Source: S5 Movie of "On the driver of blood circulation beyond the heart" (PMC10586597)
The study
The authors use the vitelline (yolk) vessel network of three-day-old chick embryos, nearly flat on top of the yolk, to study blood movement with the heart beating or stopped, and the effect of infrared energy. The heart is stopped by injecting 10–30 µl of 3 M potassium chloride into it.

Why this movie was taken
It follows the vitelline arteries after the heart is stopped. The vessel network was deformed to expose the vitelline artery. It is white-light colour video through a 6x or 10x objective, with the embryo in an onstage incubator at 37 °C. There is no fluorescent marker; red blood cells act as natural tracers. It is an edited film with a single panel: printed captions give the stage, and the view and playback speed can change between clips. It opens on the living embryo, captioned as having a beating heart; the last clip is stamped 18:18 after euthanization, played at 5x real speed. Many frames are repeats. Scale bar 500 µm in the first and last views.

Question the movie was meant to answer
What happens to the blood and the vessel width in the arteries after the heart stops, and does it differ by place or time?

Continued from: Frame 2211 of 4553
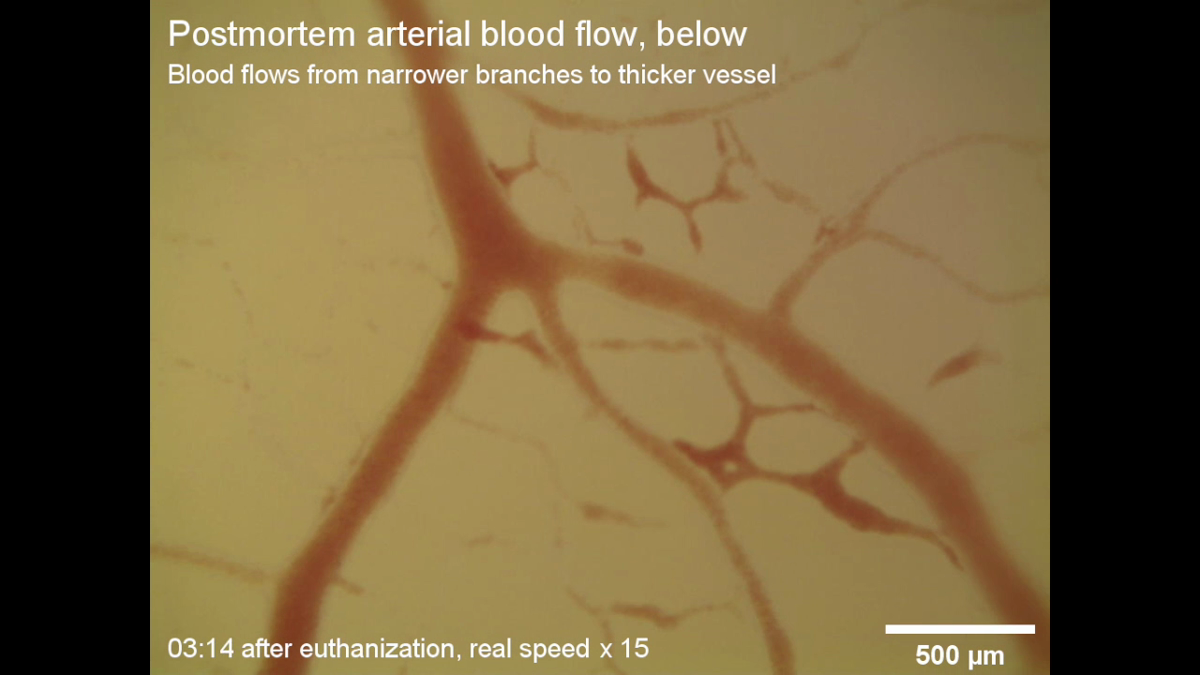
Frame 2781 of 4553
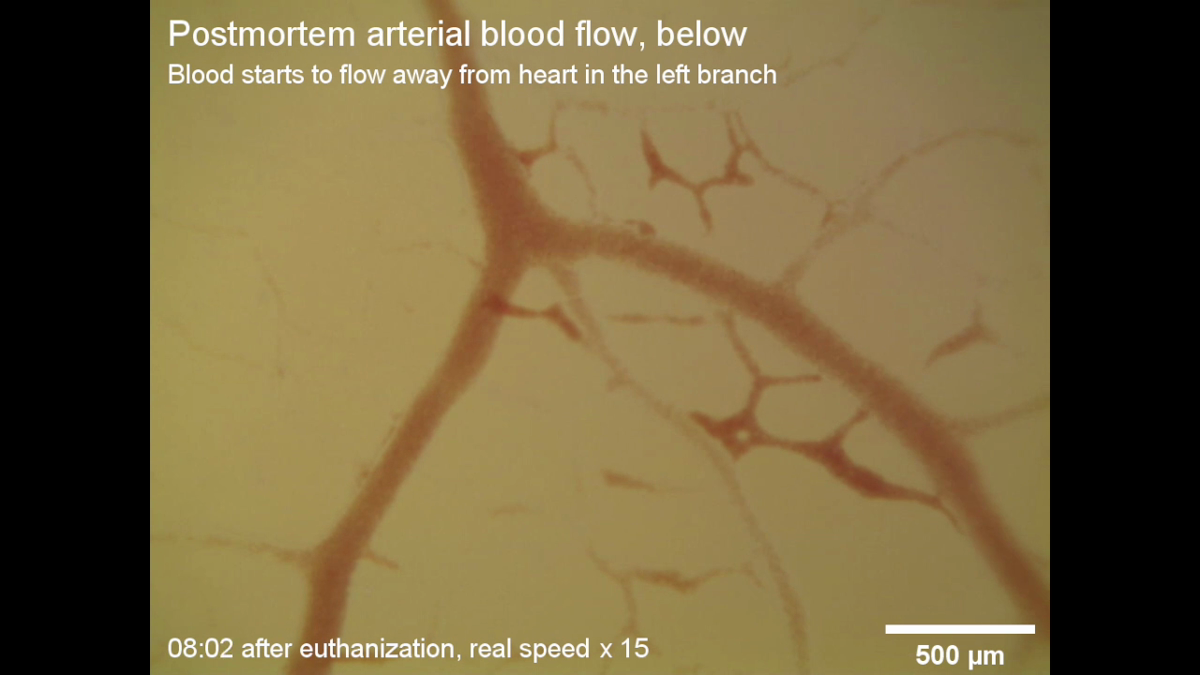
The arterial network keeps redistributing blood well after the heart has stopped, and the trunk now passes its peak of packing. The blood column upstream of the junction slims to about 107 µm by 5 min and then holds, so narrowing is largely over. The trunk and the limb opposite the stalled mesh are densest at about 4:15, then pale from about 5 min while the stalled segments stay dark. During that turn the trunk's cells drift toward the heart at about 4 µm/s, so they are being drained inward, while side branches that have nearly emptied cannot replace them.

The limb beside the mesh reverses at about 4 min: its outward creep stops and its cells move toward the junction at about 3 µm/s. This carries dense blood from farther out into its pale start, which then matches its neighbour, so that stretch was short of cells rather than fixed in local constriction.

From about 7 min the opposite limb also reverses, from flow toward the junction to outward drift of only about 1–2 µm/s, as the caption reports. Blood now enters the junction from one limb and leaves by the other. Uneven recoil or constriction could set this up, but another drive is not excluded. The thin branch between the limbs fades to a pale, grainy track.

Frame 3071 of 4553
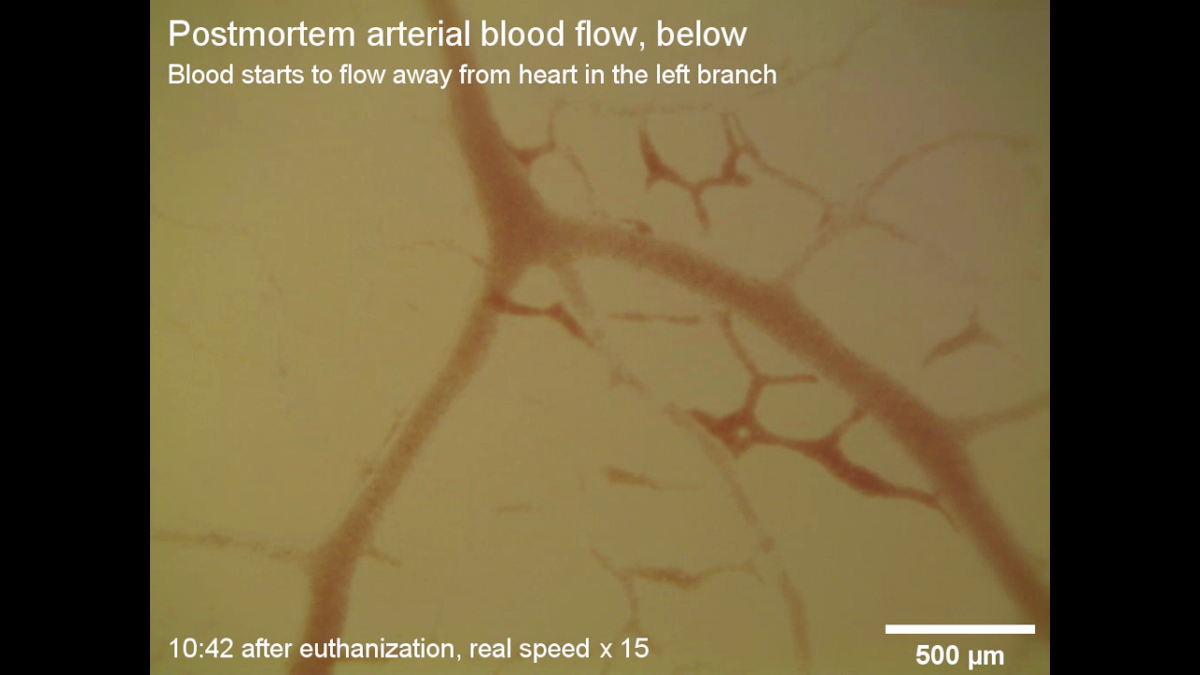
The two large limbs now carry blood in opposite directions. In the limb captioned as flowing away from the heart, cells drift outward and speed up to about 5 µm/s. In the limb beside the stalled mesh, they still creep toward the junction at about 4 µm/s. Until about 10 min the trunk also drifts slowly toward the heart, so it cannot be the source; the other limb is probably supplying the outflowing one.

That supply does not keep up. Between about 8 and 10.7 min the outflowing limb's blood column slims from roughly 95–110 to 85 µm and loses about 40% of its absorbance, most clearly after 9.5 min. Its next fork stays near 130 µm wide, but it too pales from about 9.7 min, so depletion is already moving downstream. The other limb holds near 100 µm and pales much less. Stalled segments remain dark, so lighting cannot explain this difference.

A faint line beside the thinning column is now more separate from it. If this is the wall, a plasma layer is widening; if it is tissue left behind, the wall is constricting. Uneven recoil or constriction could drive the outflow, without excluding another force.

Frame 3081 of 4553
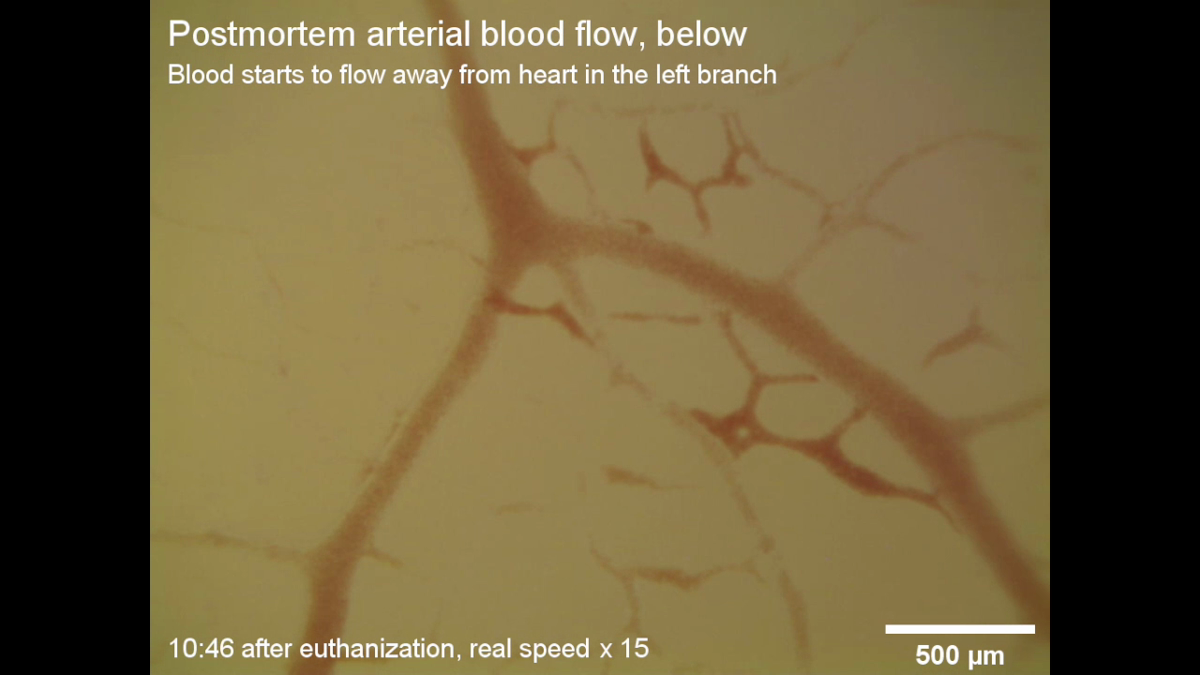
The arterial network did not change measurably over these 4 s. The depleted limb stays near 85 µm wide and the other near 100 µm, the junction remains filled, and the stalled segments keep their shape. The slow loss of red cells seen over the preceding minutes is therefore not a sudden spasm or collapse; a wall constricting or recoiling at that pace would move less than the blur of its edges in this time.

Within the depleted limb, the patches of denser and paler grain are arranged differently. At the outward drift of about 5 µm/s just established, cells would shift only about 20 µm in this interval, a fraction of the column's width, so a rearranged grain fits slow movement without a surge.

The faint line beside this limb is clear only along a short stretch, near a small side tag. I should add a third reading to the two I gave: it may be an emptied side vessel, which makes it weak evidence for a plasma layer or a retracted wall.

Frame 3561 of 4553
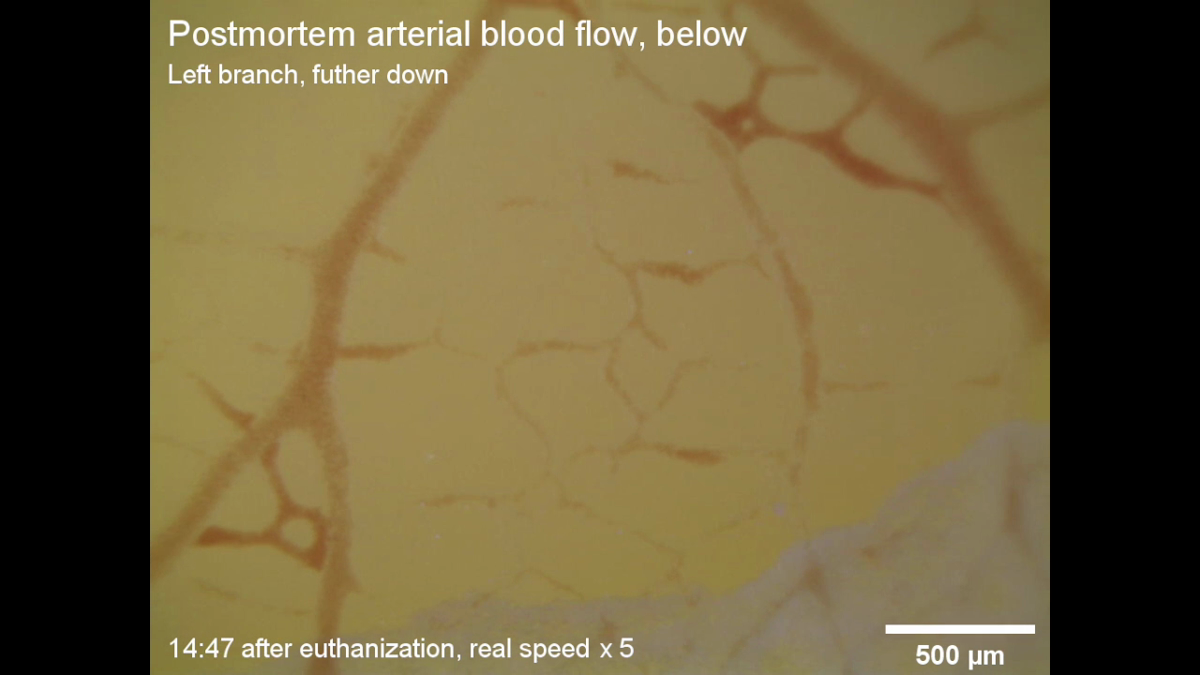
The artery's loss of red cells spreads downstream and then into the trunk and second limb, as one flow pattern gives way to another. In the first limb, cells drift outward throughout at roughly 5–10 µm/s, its column thins to about 70–80 µm, and its next fork is already pale by about 11:20, slimming toward 100 µm. The fork's depletion was therefore not caused by a fixed constriction beside the junction.

Until about 13 min the second limb still moves toward the junction, at about 3–4 µm/s, so it continues to supply the first limb. Around 12 min the trunk begins to drift outward, at about 3 µm/s, and from about 13 min the second limb turns outward as well, reaching about 5 µm/s by 14 min. This independently supports the captioned change to flow away from the heart in both branches. The trunk and second limb pale as this happens, so cells leave them faster than blood arriving from nearer the heart replaces them.

These turns occur without any marked change in the width of the trunk or second limb. Slow recoil or constriction, residual pressure or another drive could each contribute. The last view is farther down the first limb, so the stalled mesh there and the better-filled stretch of thin branch may be differences of place.

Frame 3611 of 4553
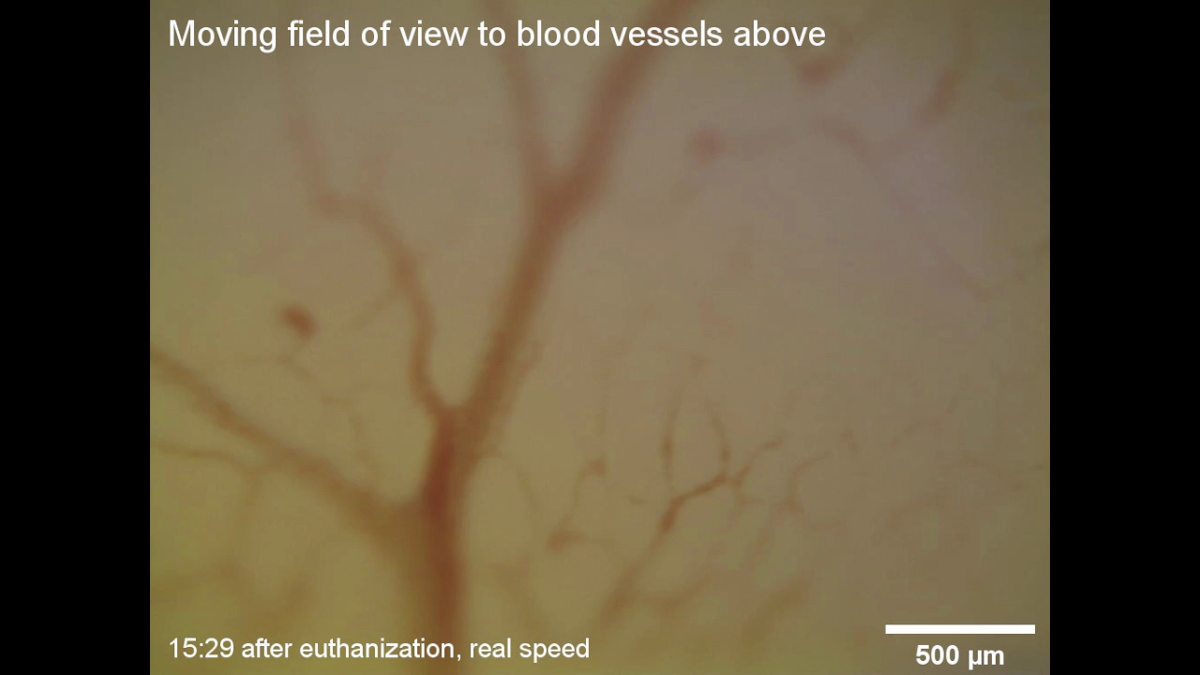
The embryo's yolk circulation still holds a great deal of blood at 15:29, but unevenly. The view leaves the depleted artery for vessels above it, so these contrasts belong to place and do not show that anything refilled. On the way, one area of plexus is a dense mesh with well-filled channels beside faint, broken ones, and a neighbouring area is nearly blank. Red cells draining from arterial side branches may have collected in such channels, but without a living view of that mesh, trapped cells present before arrest are equally possible.

The large vessels reached last are the vitelline artery and vein that overlapped in the living view: the fork, the winding vessel between its limbs and the small dark body beside it all match. They remain open, with limbs roughly 100 µm wide, though soft focus makes this approximate. In life the paler limb was about 150 µm and the darker one about 175–185 µm, so this territory has narrowed too. Where the limbs converge, a dense core lies within a paler, broader column, as stacked blood columns would give. No flow direction is resolved.

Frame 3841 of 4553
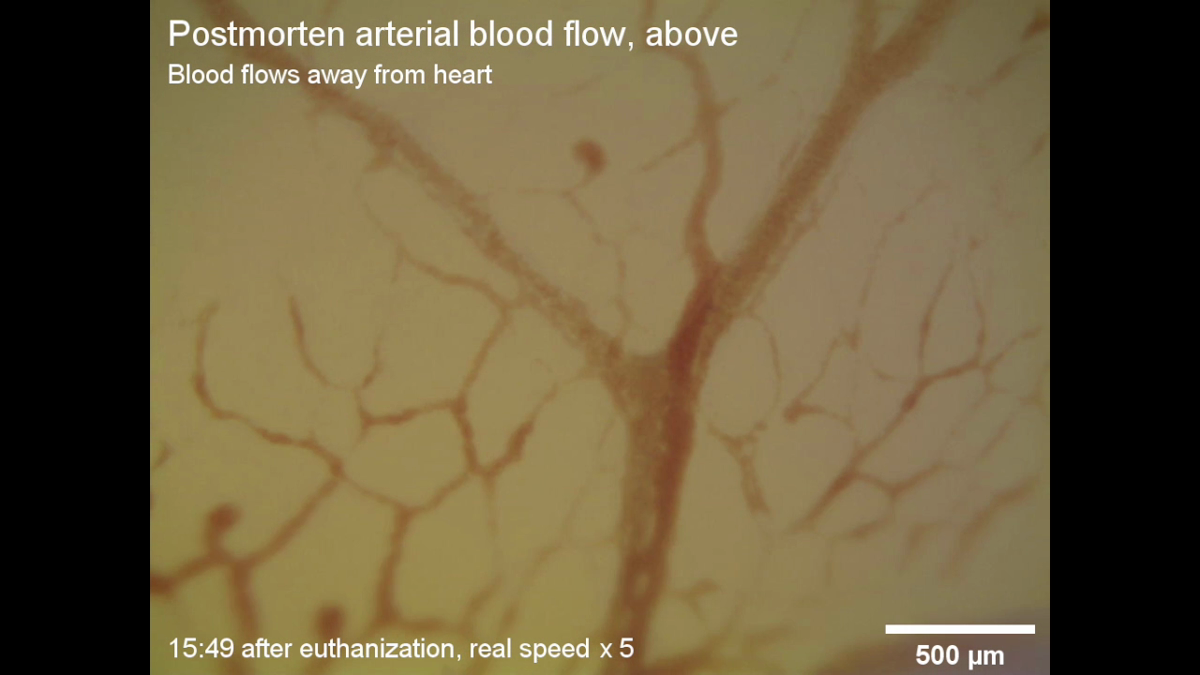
The artery in this second territory still carries a loose suspension of red cells at 15:49, and sharper focus now lets me separate the stacked vessels. The wide, pale, grainy column is the artery: it forks into two limbs of similar grain. The denser, smoother strand crosses it and continues as the narrow, winding vessel between the limbs, so it is probably a vein, still packed with cells.

This fork was seen in life, which makes the change clear. The limb that was always pale has slimmed from about 150 to 90 µm. The limb that was dark and about 180 µm wide is now near 90 µm and less than half as absorbing; probably a vein lay over it and has emptied, exposing the artery. The plexus changed the opposite way: on the yolk side it was faint and thinly filled in life and now forms a dense network, so many of its trapped cells collected after arrest.

The grain in both limbs changes, consistent with the captioned flow away from the heart, though direction is not resolved. Slow recoil or constriction, or another drive, could move cells this late; so could settling along a slope in the deformed network.

Small clear gaps in the trunk recur in about the same place, suggesting spaces between adjoining vessels rather than drifting plasma.

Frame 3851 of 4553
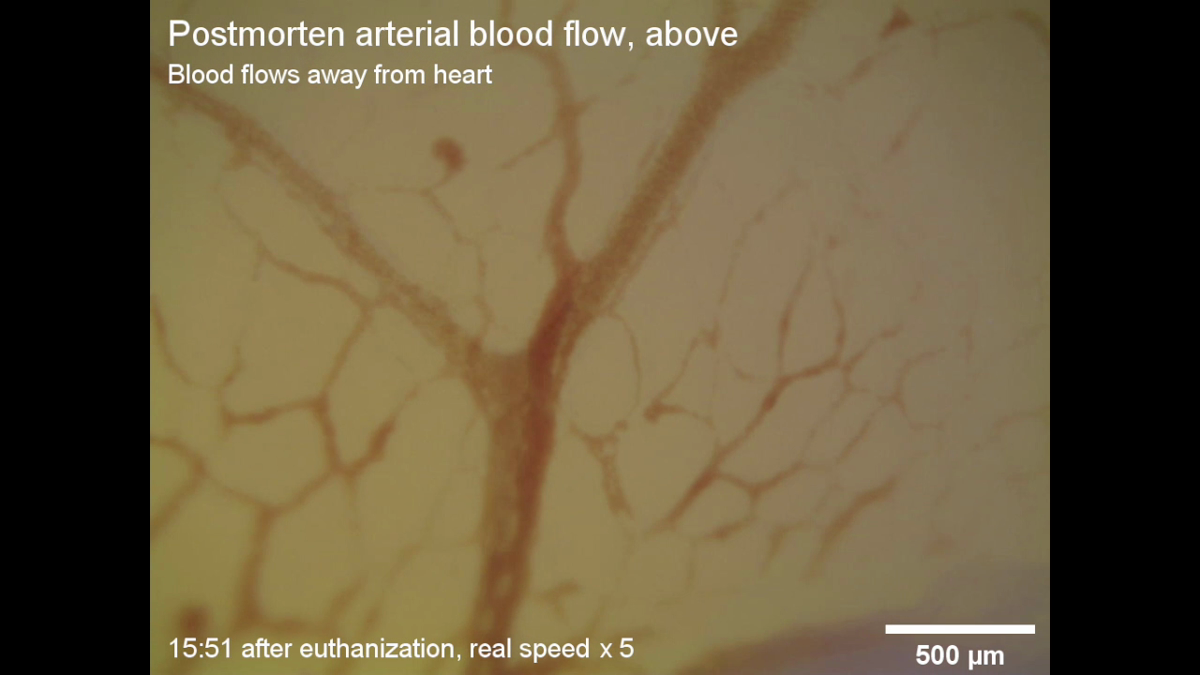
The arterial network did not measurably change over these 2 s. The view slides sideways, so the additional plexus beyond the second limb is a difference of place. Both limbs stay near 90 µm wide with the same loose, pale grain, and the vein crossing the trunk stays densely packed. Any wall movement at this stage is therefore too slow to show in so short a time, and the captioned flow away from the heart cannot be confirmed from grain that shifts along with the view.

The clear gaps low in the trunk keep their position relative to the fork while the whole network moves. This strengthens the reading that they are fixed spaces between adjoining vessels, since plasma pockets carried by the blood would probably drift.

The plexus on this side was also seen in life, when its channels carried loose, separate files of red cells. It now has short dense segments joined by faint links, nearly twice as contrasted against the tissue. Red cells have therefore probably packed into some stretches after arrest while the connections between them lost cells, rather than having been trapped there all along.

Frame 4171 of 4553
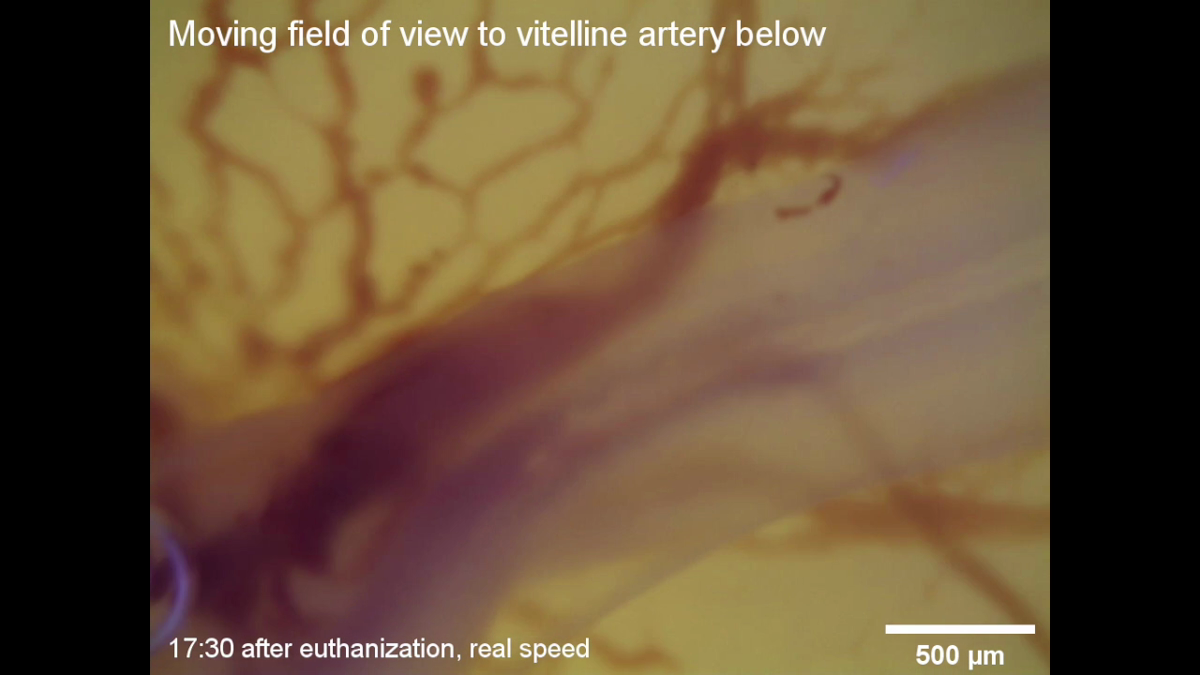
The artery in this second territory is still losing red cells, so the depletion is not confined to the first one. Between 15:51 and 16:36, the limb on the side of the well-filled plexus becomes about 30% paler and patchier, with clear gaps among its cells, and the junction pales too. The other limb loses about 20%, near its origin and farther out alike. Both blood columns also slim, by roughly 10–25%, so loss of cells and narrowing go together here and their shares cannot be separated. The vein and trapped plexus segments change by only a few percent, which rules out a simple lighting change. This supports the captioned outward flow with poor replacement from the trunk, but does not identify its drive.

By 17:30 the view is crossing the embryo's body. A thick, blood-filled vessel gathers yolk branches and widens into a very dark mass, probably a vitelline vein approaching the heart. Blood may have pooled there as arterial blood ran off, but overlying tissue adds darkness, and without a matching living view I cannot show accumulation after arrest.

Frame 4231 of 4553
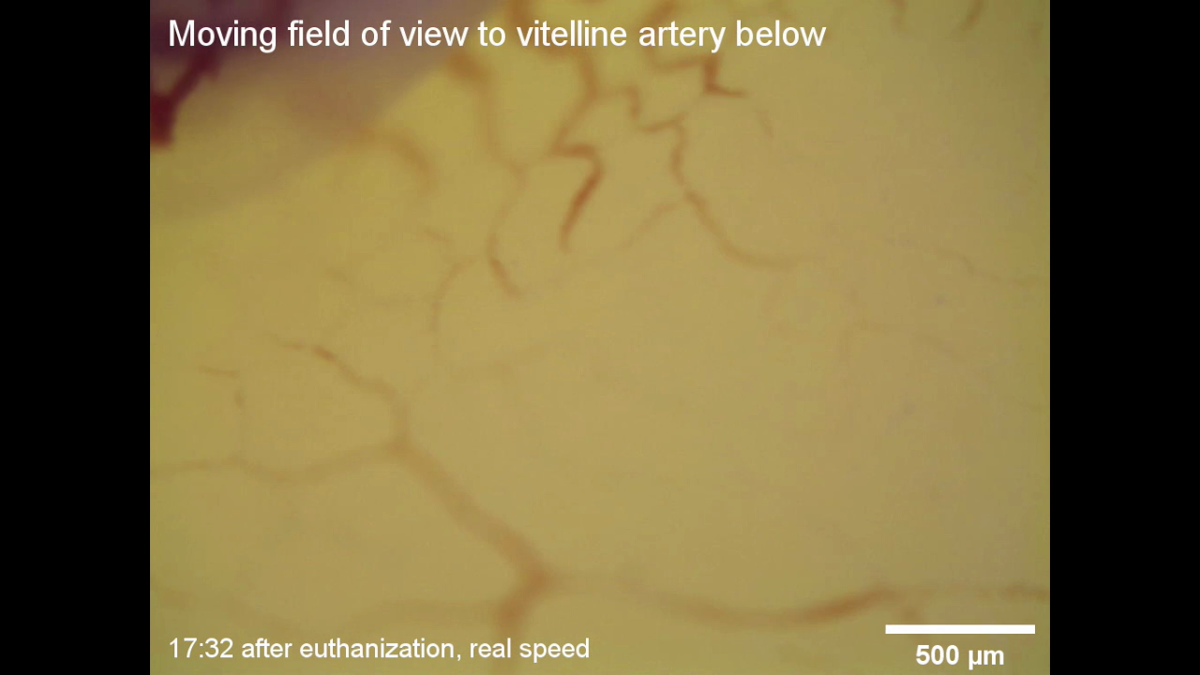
The embryo's own vessels still hold abundant blood 17.5 min after arrest, while parts of the yolk network beyond it carry very little. The view sweeps from body to head and onto the yolk in about 2 s, so these are contrasts of place, not new redistribution. The large head vessels, probably veins, remain continuous and dark, as does the mass along the trunk. This fits red cells settling into central veins as arterial pressure ran off, but without matching living views the blood may simply have stayed there.

A blood-filled arch beside the head, probably part of the heart loop, keeps its outline in successive views, consistent with arrest. A ragged dark mass on the head's opposite side could be pooled blood or bleeding after the cardiac injection.

On the yolk, short dense segments end abruptly among faint tracks, and a paler, forked vessel, roughly 80 µm wide, tapers into broken columns. That pattern suggests uneven drainage, although regressing plexus could look similar. This vessel is probably a side branch of the first artery rather than the artery itself, as it is thinner than either of that artery's limbs and lies on the way back to them.

